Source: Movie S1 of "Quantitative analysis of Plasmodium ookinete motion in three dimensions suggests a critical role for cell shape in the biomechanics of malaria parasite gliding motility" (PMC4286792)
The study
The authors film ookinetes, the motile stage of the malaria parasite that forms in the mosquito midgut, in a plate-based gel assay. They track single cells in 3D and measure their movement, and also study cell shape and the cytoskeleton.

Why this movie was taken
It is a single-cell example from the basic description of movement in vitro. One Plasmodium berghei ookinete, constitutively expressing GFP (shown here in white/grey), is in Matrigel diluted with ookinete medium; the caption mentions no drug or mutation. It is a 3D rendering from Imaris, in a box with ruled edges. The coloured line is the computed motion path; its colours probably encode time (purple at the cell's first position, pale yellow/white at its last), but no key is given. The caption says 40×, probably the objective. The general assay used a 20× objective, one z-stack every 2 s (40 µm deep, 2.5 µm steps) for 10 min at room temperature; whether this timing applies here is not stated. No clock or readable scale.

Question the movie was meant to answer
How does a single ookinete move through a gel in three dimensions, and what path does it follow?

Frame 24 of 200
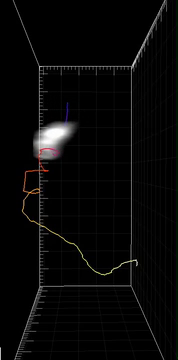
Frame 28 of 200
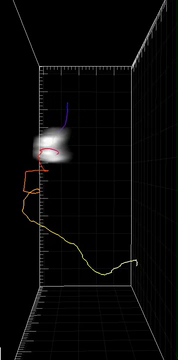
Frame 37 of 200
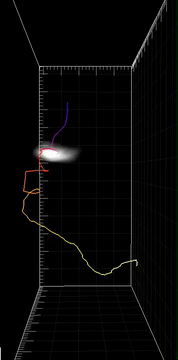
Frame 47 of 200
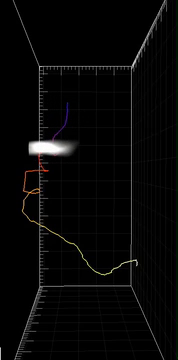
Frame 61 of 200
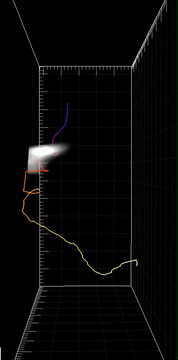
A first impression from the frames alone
Turns have one consistent sense and, as rendered, trace a right-handed corkscrew. My notes called handedness unresolvable, but the frames contain more information than that. In each turn the front runs away from the flat edge (28-34, 66-74, 97-102). The body then reappears cut further out in perspective, so nearer the viewer (46, 74-80, 114), as it comes back toward that edge, and finally heads forward along it. The two small loops on the track are both traced in the same, anticlockwise sense on screen. An anticlockwise circuit that advances toward the viewer is a right-handed helix. A fixed sense over three turns argues for a built-in chirality of body or motor rather than random steering. As I recall, other work reports ookinetes as left-handed. This cell is therefore either displayed mirror-imaged (stack order or axis flip), misread in depth, or an exception.

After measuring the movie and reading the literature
Movie probably shows a left-handed parasite mirrored
One malaria parasite in this movie probably spirals as a right-handed corkscrew on screen, opposite to the paper's left-handed result, and the likely reason is that the authors' imaging system records space in mirror image, as their own supplement explains.

First, what went against the reading. The obvious handedness measures are not safe in this movie. The cell is cut by the left face of the box, and simulated left-handed cells cut in the same way often score as right-handed: 29 of 61 reach an index of +83 or more. The real cell's +100 is therefore not proof, and my earlier reliance on it is withdrawn. The decisive test, signed torsion from the original coordinates, cannot be run here.

What is seen, in one cell over about three turns, is narrower. The position of the cut edge under the box's perspective shows the ookinete coming towards the viewer, from about 25 to 47 um off the back wall, with a jump at each return to the edge. The axis lies about 22 degrees from the line of sight. Two of three turns draw anticlockwise loops; the second is a cusp. In two of three turns the body rises on the side away from the cut, against its downward drift. A helix model that includes the cut fits right-handed motion better than left-handed, cost 2.71 against 5.43, and recovers the correct hand in one synthetic case of each. The fit is imperfect, with a radius of 0.97 um against the published 2.2. As rendered, the path is thus probably, not certainly, right-handed.

The biology needs no exception. Ookinetes in this assay are left-handed, 80.0 +/- 20.8%, and the wild-type plot in Fig. 6B stays on the left-handed side, outliers included. The authors calibrated their system with two stacked reference slides and found that it mirrors the object, so right-handed data mean left-handed paths. A normal cell shown without correction should look right-handed. That this 40x movie passed through the mirrored pipeline is inferred; Methods name a 20x objective. Whether body shape or motor sets the hand is untested here.

Fig. 2A is a still of the same cell. The four other motion movies cannot decide: none resolves handedness of an advancing cell. Toxoplasma shows the same left-handed corkscrew. What is left beyond the paper is a caution for readers: do not judge handedness by eye from Movie S1 or Fig. 2A, which probably show the mirror image of the stated result.

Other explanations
(1) Clipping makes the sense look right-handed, so the rendered path is not resolvable or is left-handed: about 10%. For: left-handed simulations often give positive indices. Against: a model that includes clipping still prefers right-handed and recovers a left-handed synthetic case; the body rises on the unclipped side in 2 of 3 turns.
(2) Truly right-handed cell: about 3%. For: 40x pipeline undocumented. Against: Fig. 6B shows wild-type chirality positive (left), its lowest plotted outlier still above zero; Table 1 80.0 +/- 20.8%.
(3) Depth reversed: about 1%. It would flip the sign, but perspective and box lines give depth.
(4) Chance run of turns: about 3%. |index|>=90 in 2.6% of drifting random walks, simulated without clipping.

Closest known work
PMC4286792 (source, opened): fixed left-handedness and the mirrored coordinates are both reported. Left as new: only that this one rendering probably appears right-handed and is not flagged as mirrored.
PMC3906025 (Toxoplasma in Matrigel, opened): all left-handed corkscrews, handedness checked with chiral reference slides; different parasite.
PMC9719560 and PMC12607714 (ookinete microtubules; not opened, openings only): path handedness not mentioned in the openings.

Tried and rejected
The chirality index and winding number were withdrawn as sign tests after a check. My earlier statement that left-handed simulations stay below +35 held only for the single setting first tried. Depth for f24-43 is extrapolated; dropping those frames leaves the real values similar. Centroid radius (1.2 um) is not trusted because the body is truncated. S6-S8 (fixed cell shape) were not opened, as they show no motion.

